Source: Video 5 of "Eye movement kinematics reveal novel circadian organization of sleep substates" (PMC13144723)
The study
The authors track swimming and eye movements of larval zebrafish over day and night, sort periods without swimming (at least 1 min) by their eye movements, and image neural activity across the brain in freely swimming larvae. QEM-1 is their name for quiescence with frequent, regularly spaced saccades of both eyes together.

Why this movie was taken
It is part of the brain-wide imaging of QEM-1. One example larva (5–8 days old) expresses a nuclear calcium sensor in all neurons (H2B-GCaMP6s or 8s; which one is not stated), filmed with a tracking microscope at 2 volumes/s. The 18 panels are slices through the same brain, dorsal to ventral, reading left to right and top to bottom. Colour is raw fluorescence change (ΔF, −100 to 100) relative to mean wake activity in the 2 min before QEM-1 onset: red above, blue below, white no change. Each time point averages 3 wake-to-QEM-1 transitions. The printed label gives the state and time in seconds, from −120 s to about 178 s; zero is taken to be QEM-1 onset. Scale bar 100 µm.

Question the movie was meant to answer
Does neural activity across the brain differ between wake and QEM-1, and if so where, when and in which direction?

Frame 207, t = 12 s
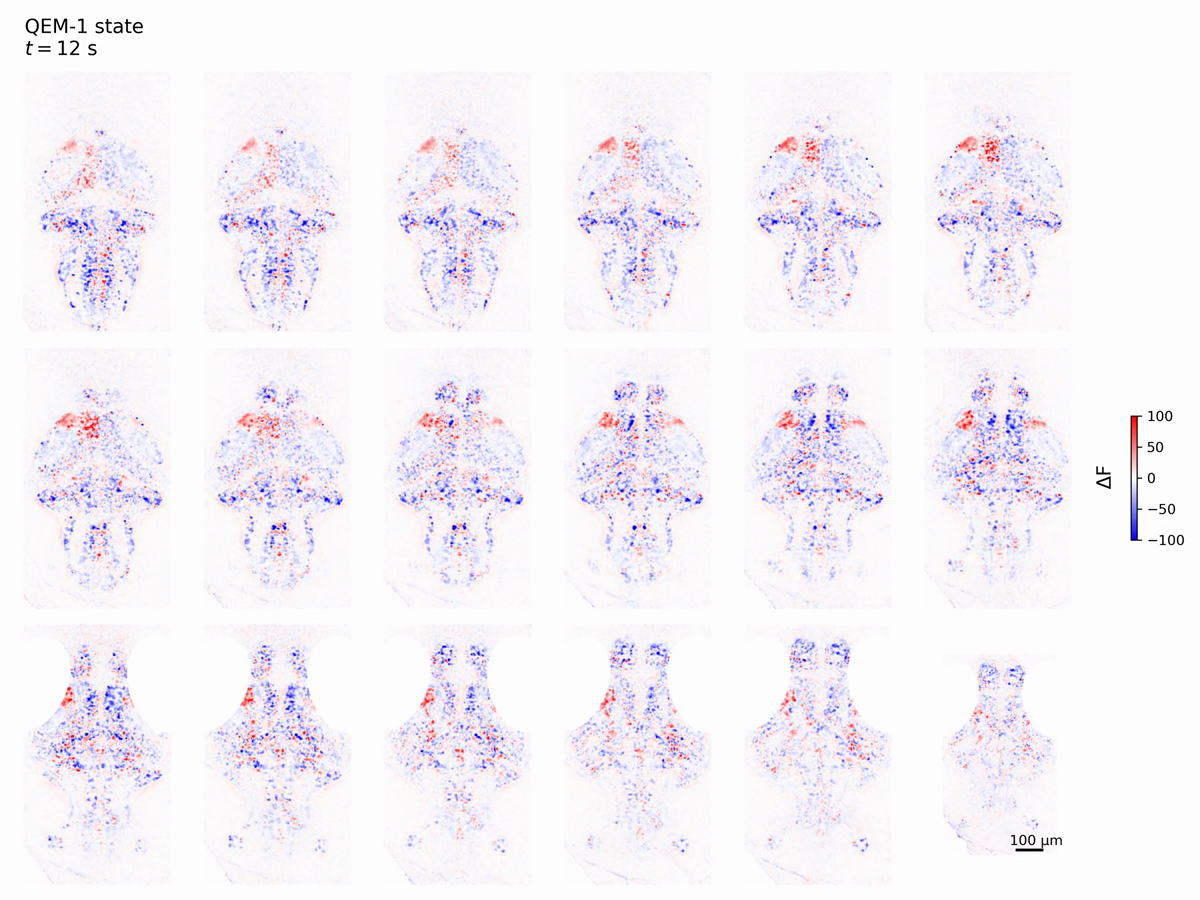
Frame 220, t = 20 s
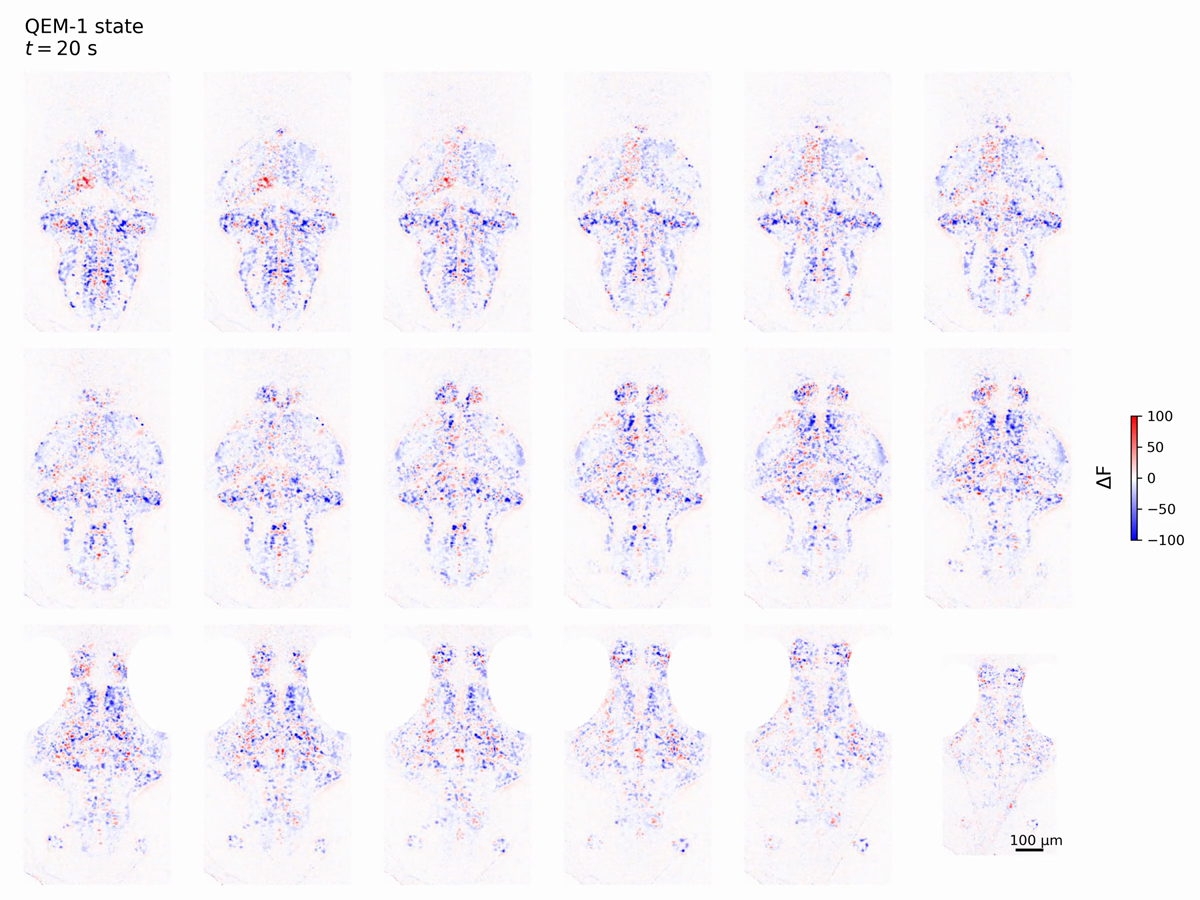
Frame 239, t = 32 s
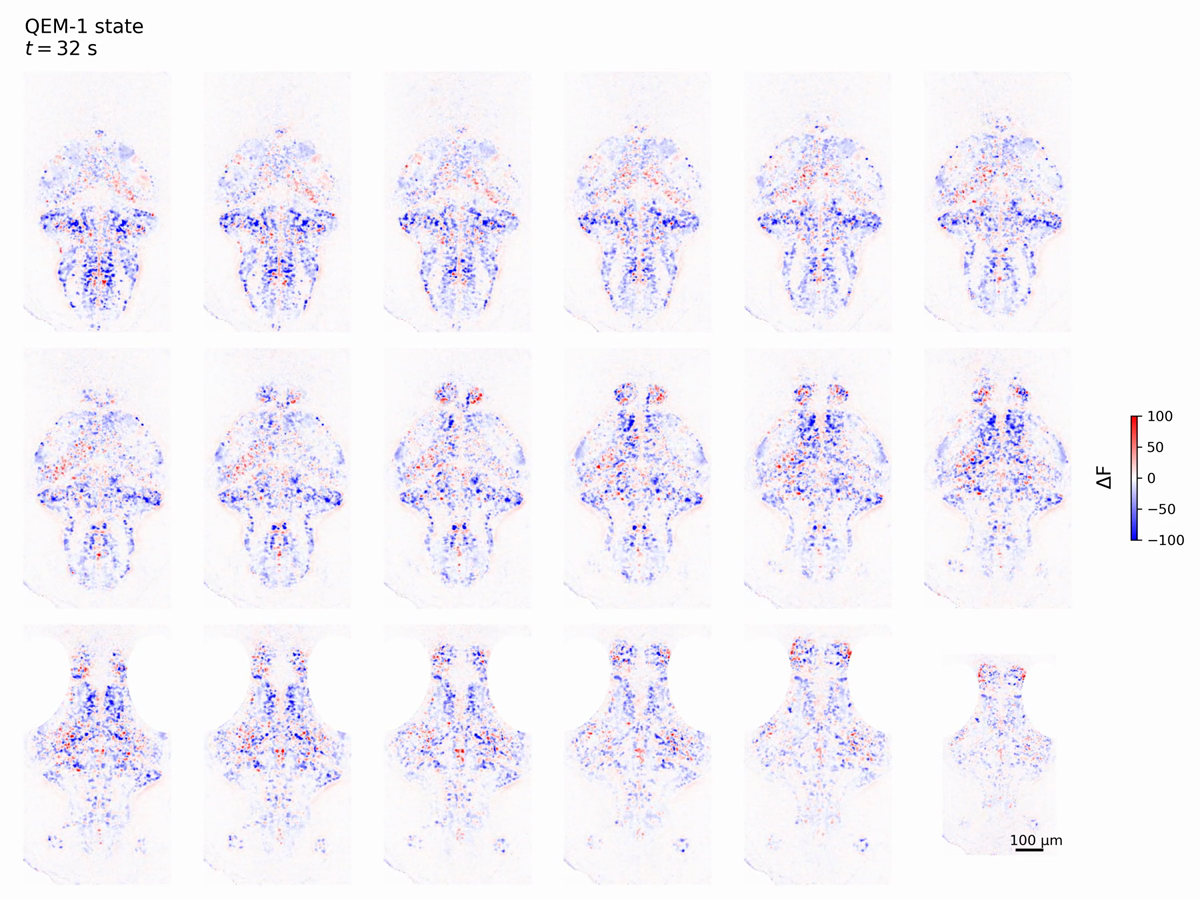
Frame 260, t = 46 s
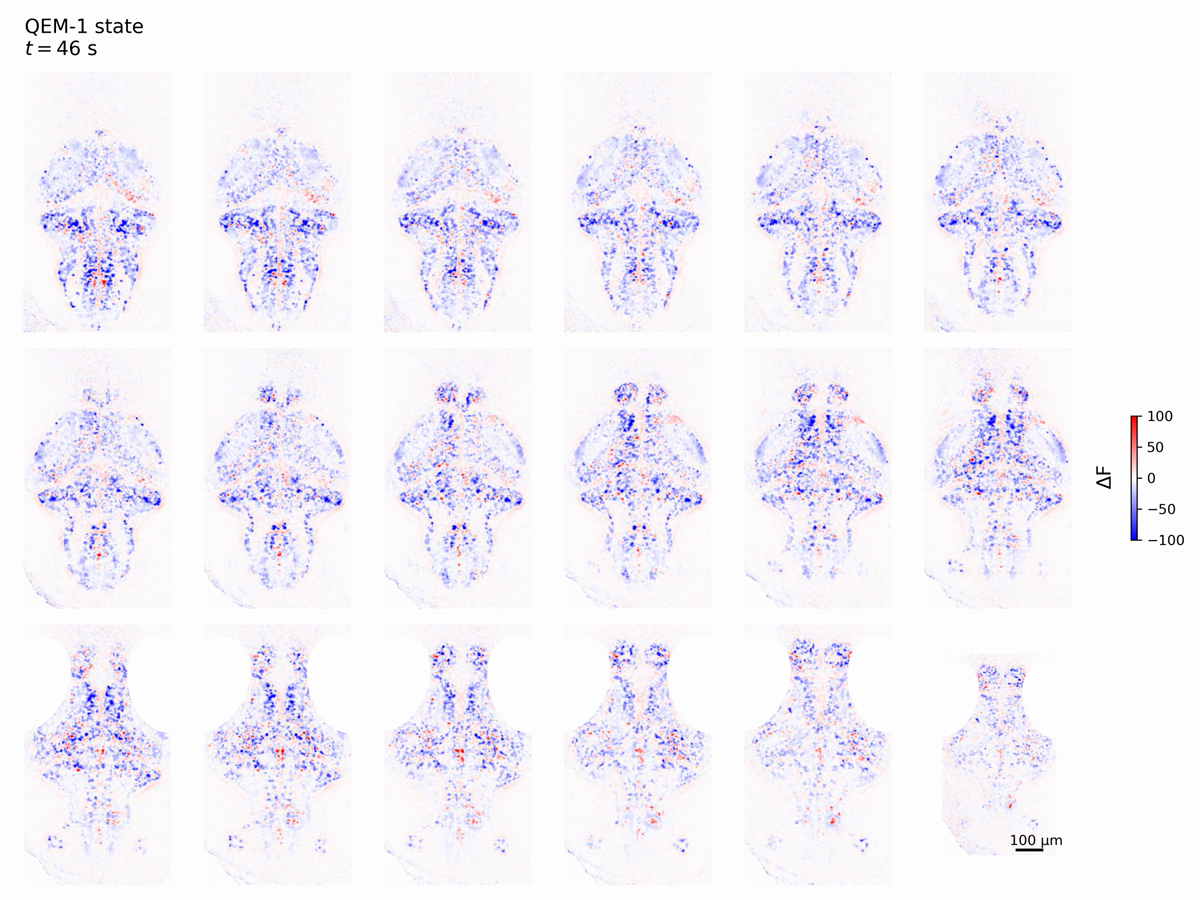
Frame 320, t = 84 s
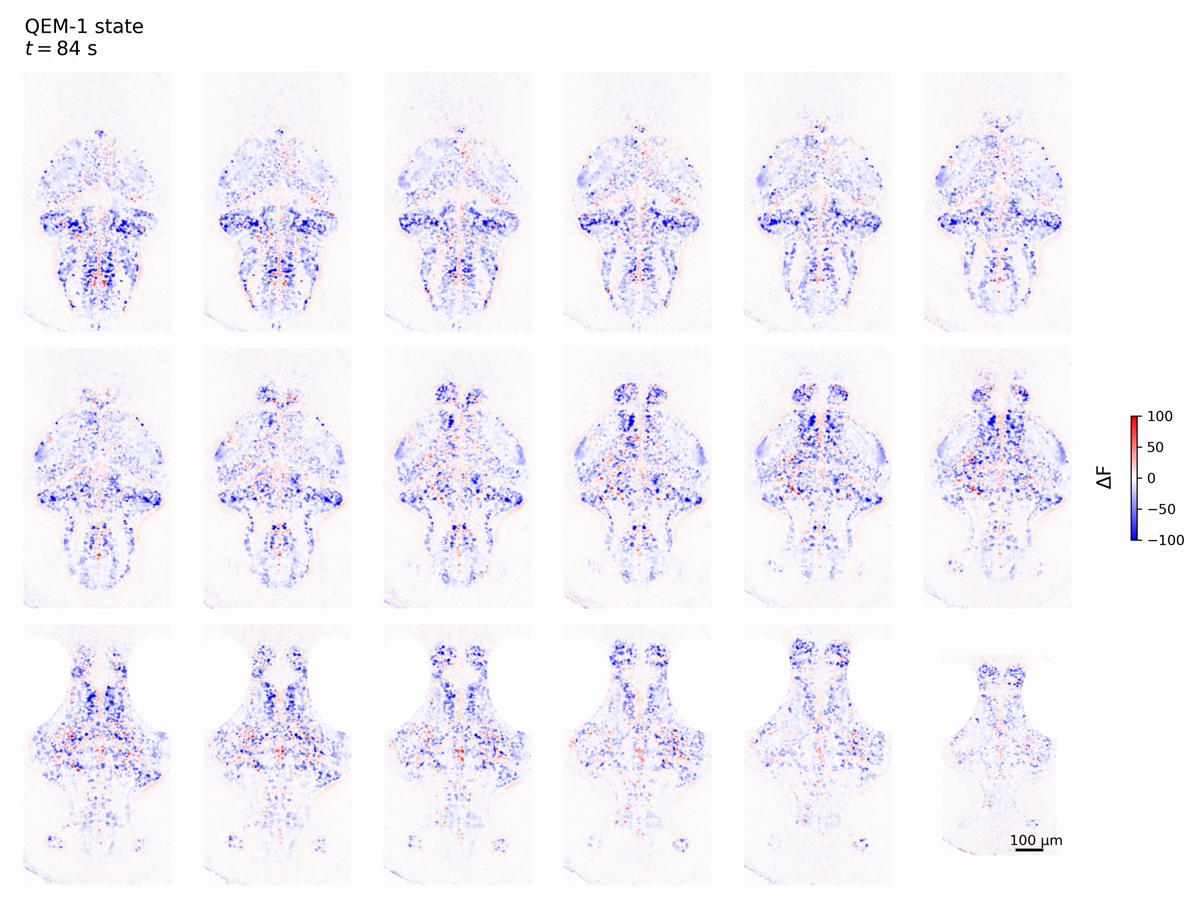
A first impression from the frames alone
Two-sided seesaw in the caudal hindbrain while the motor columns stay evenly low. Seen: during QEM-1 one ventral caudal hindbrain cluster, then its partner, rises above the waking average (one side near 46, 58, 70, 78, 90 and 148 s, the other near 40, 64, 84, 136 and 170 s). Dorsal midline cells on the same side tend to rise too, while cerebellum and hindbrain columns stay low on both sides. Known: abducens and gaze-holding neurons on each side fire for gaze to their own side. Inference: this could be the oculomotor output that continues when swimming stops. Unsynchronised saccades in three trials should largely cancel, so a seesaw that survives averaging means one trial dominates, gaze is biased for many seconds, or eye timing is tied to onset.

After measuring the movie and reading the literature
Left-right eye-movement nuclei alternate during fish quiescence
While a resting zebrafish larva's swimming-related brain areas stay dim, small paired cell groups on the left and right of the hindbrain brighten in turn, as expected of the neurons that swing both eyes from side to side, and the source paper already plots this.

When a zebrafish larva stops swimming and enters QEM-1, its eyes keep flicking together from side to side. The muscles are driven by the abducens nuclei, paired groups low in the hindbrain, and by the oculomotor nuclei in the opposite midbrain. The first reader saw two ventral hindbrain clusters taking turns to brighten. That is real in this one fish. Whether it follows gaze here cannot be tested: the movie is an average of three transitions with no eye trace or atlas.

I decoded the colours into 150 time points, 2 s apart. Two rows of spots per side are the most variable cells of the ventral hindbrain. Rows of one side rise together (r=0.93 and 0.90); the caudal left and right oppose (r=−0.46), the rostral pair barely (−0.08). Outside the reference slice, 10 of 11 left and 15 of 15 right spots follow their side, the same cells recurring across slices. Ten of the reader's 11 times hold; at 64 s both sides are up. Lateral cerebellum and columns fall on both sides and ignore the seesaw.

One part of the title is wrong. The medial dorsal columns sway: 37 of 38 spots follow their own side, and this survives correction for selection, although raw left and right are not opposed. An opposite-side midbrain spot moves with the left cluster; its mirror is not significant.

Brain roll is a poor rival: the paper finds roll unrelated to eye angle (Supplementary Fig. 9), and hemispheric brightness barely follows the seesaw (r=0.16). Peak spacing near 12 s fits the saccade rate, but other regions give the same, so I do not count it. The wake period does not reproduce the map.

The reader argued that unsynchronised trials should largely cancel. In simulation, three random-phase trials keep about 57% of the amplitude, so no special trial or onset locking is needed.

The source paper already has this: neurons encoding QEM-1 eye movements lie mainly in the abducens nucleus, and Supplementary Fig. 12 maps them in 11 fish and plots left and right alternating in QEM-1. The dorsal cells match gaze-tuned cells mapped before (PMC8260785), and a gaze-turn oscillator is known (PMC5608914).

What remains is modest: dorsal medial cells, partly where turn-bias neurons were mapped, still follow the rhythm while suppressed. Whether they are turn-related is untested.

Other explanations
Brain roll or lateral illumination: about 2%. Roll is larger in QEM-1, but the paper finds roll and eye angle uncorrelated (0.03 ± 0.04, n=10 fish; Supplementary Fig. 9). In the movie, whole-hemisphere right-minus-left correlates only 0.16 with the seesaw, lateral structures |r|≤0.10, and the midbrain spot has the opposite sign. Roll itself cannot be measured in the movie.
Registration jitter: about 1%. Residual vertical shift SD 0.018 px, though its correlation with the seesaw is −0.29; no horizontal shift at 0.05 px resolution. Clusters brighten as whole spots.
Chance alternation of noisy cells: about 1%. Only 1.1% of mirrored pairs are as opposed, and the spot counts agree.
Caudal gaze integrator or inferior olive: about 3%. Ventral position alone would allow it; the two-row layout matches the outlined abducens. Untested by registration.
Light bleeding from the ventral clusters into the dorsal midline: possible for the part directly above (about 10%), unlikely for the strip 40-50 px further forward.
One dominant trial or onset-locked saccades: cannot be tested in an averaged movie; not needed.

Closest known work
Nearest: PMC13144723 (source; opened): the same result, with eye tracking, atlas and n=11 fish. Left over: only the same-side swaying of dorsal medial cells in QEM-1.
PMC8260785 (opened in passages): spontaneous saccades in larval zebrafish; ipsilateral tonic and burst-tonic cells in ventral r5/6 (abducens), dorsal r5/6 and dorsal r2/3, contraversive cells in r1. It covers the dorsal cells too; in the passages read it does not deal with QEM-1.
PMC5608914 (opened in passages): self-oscillating hindbrain population pacing saccades and turn direction, with ipsiversive rostral hindbrain clusters. Same alternation; no QEM-1 in the passages read.
PMC6936144 and PMC8209155 (abstracts only): eye position and saccade coding in larval hindbrain.

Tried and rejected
Peak-interval timing as a saccade signature: rejected; other mirrored ROI pairs give the same 12 s median. Wake as a replication of the map: failed; map correlation 0.11 (dorsal hindbrain 0.25), with wake dominated by brain-wide activity, though the caudal pair still opposes (r=−0.37). Midbrain spot: one side only (r=−0.63; mirror 0.29, p about 0.1). Raw dorsal midline left versus right is not opposed (r=0.15); it becomes so (−0.42) after removing shared signal. Single dorsal midline ROIs on the right miss the 5% level in panels 1-3, as does the rostral left ROI in panel 3. Large 11x11 ROIs diluted the signal, so 5x5 were used. Lead or lag not resolvable. ROIs for dorsal and midbrain cells were first chosen from the map, so selection-corrected tests were added.

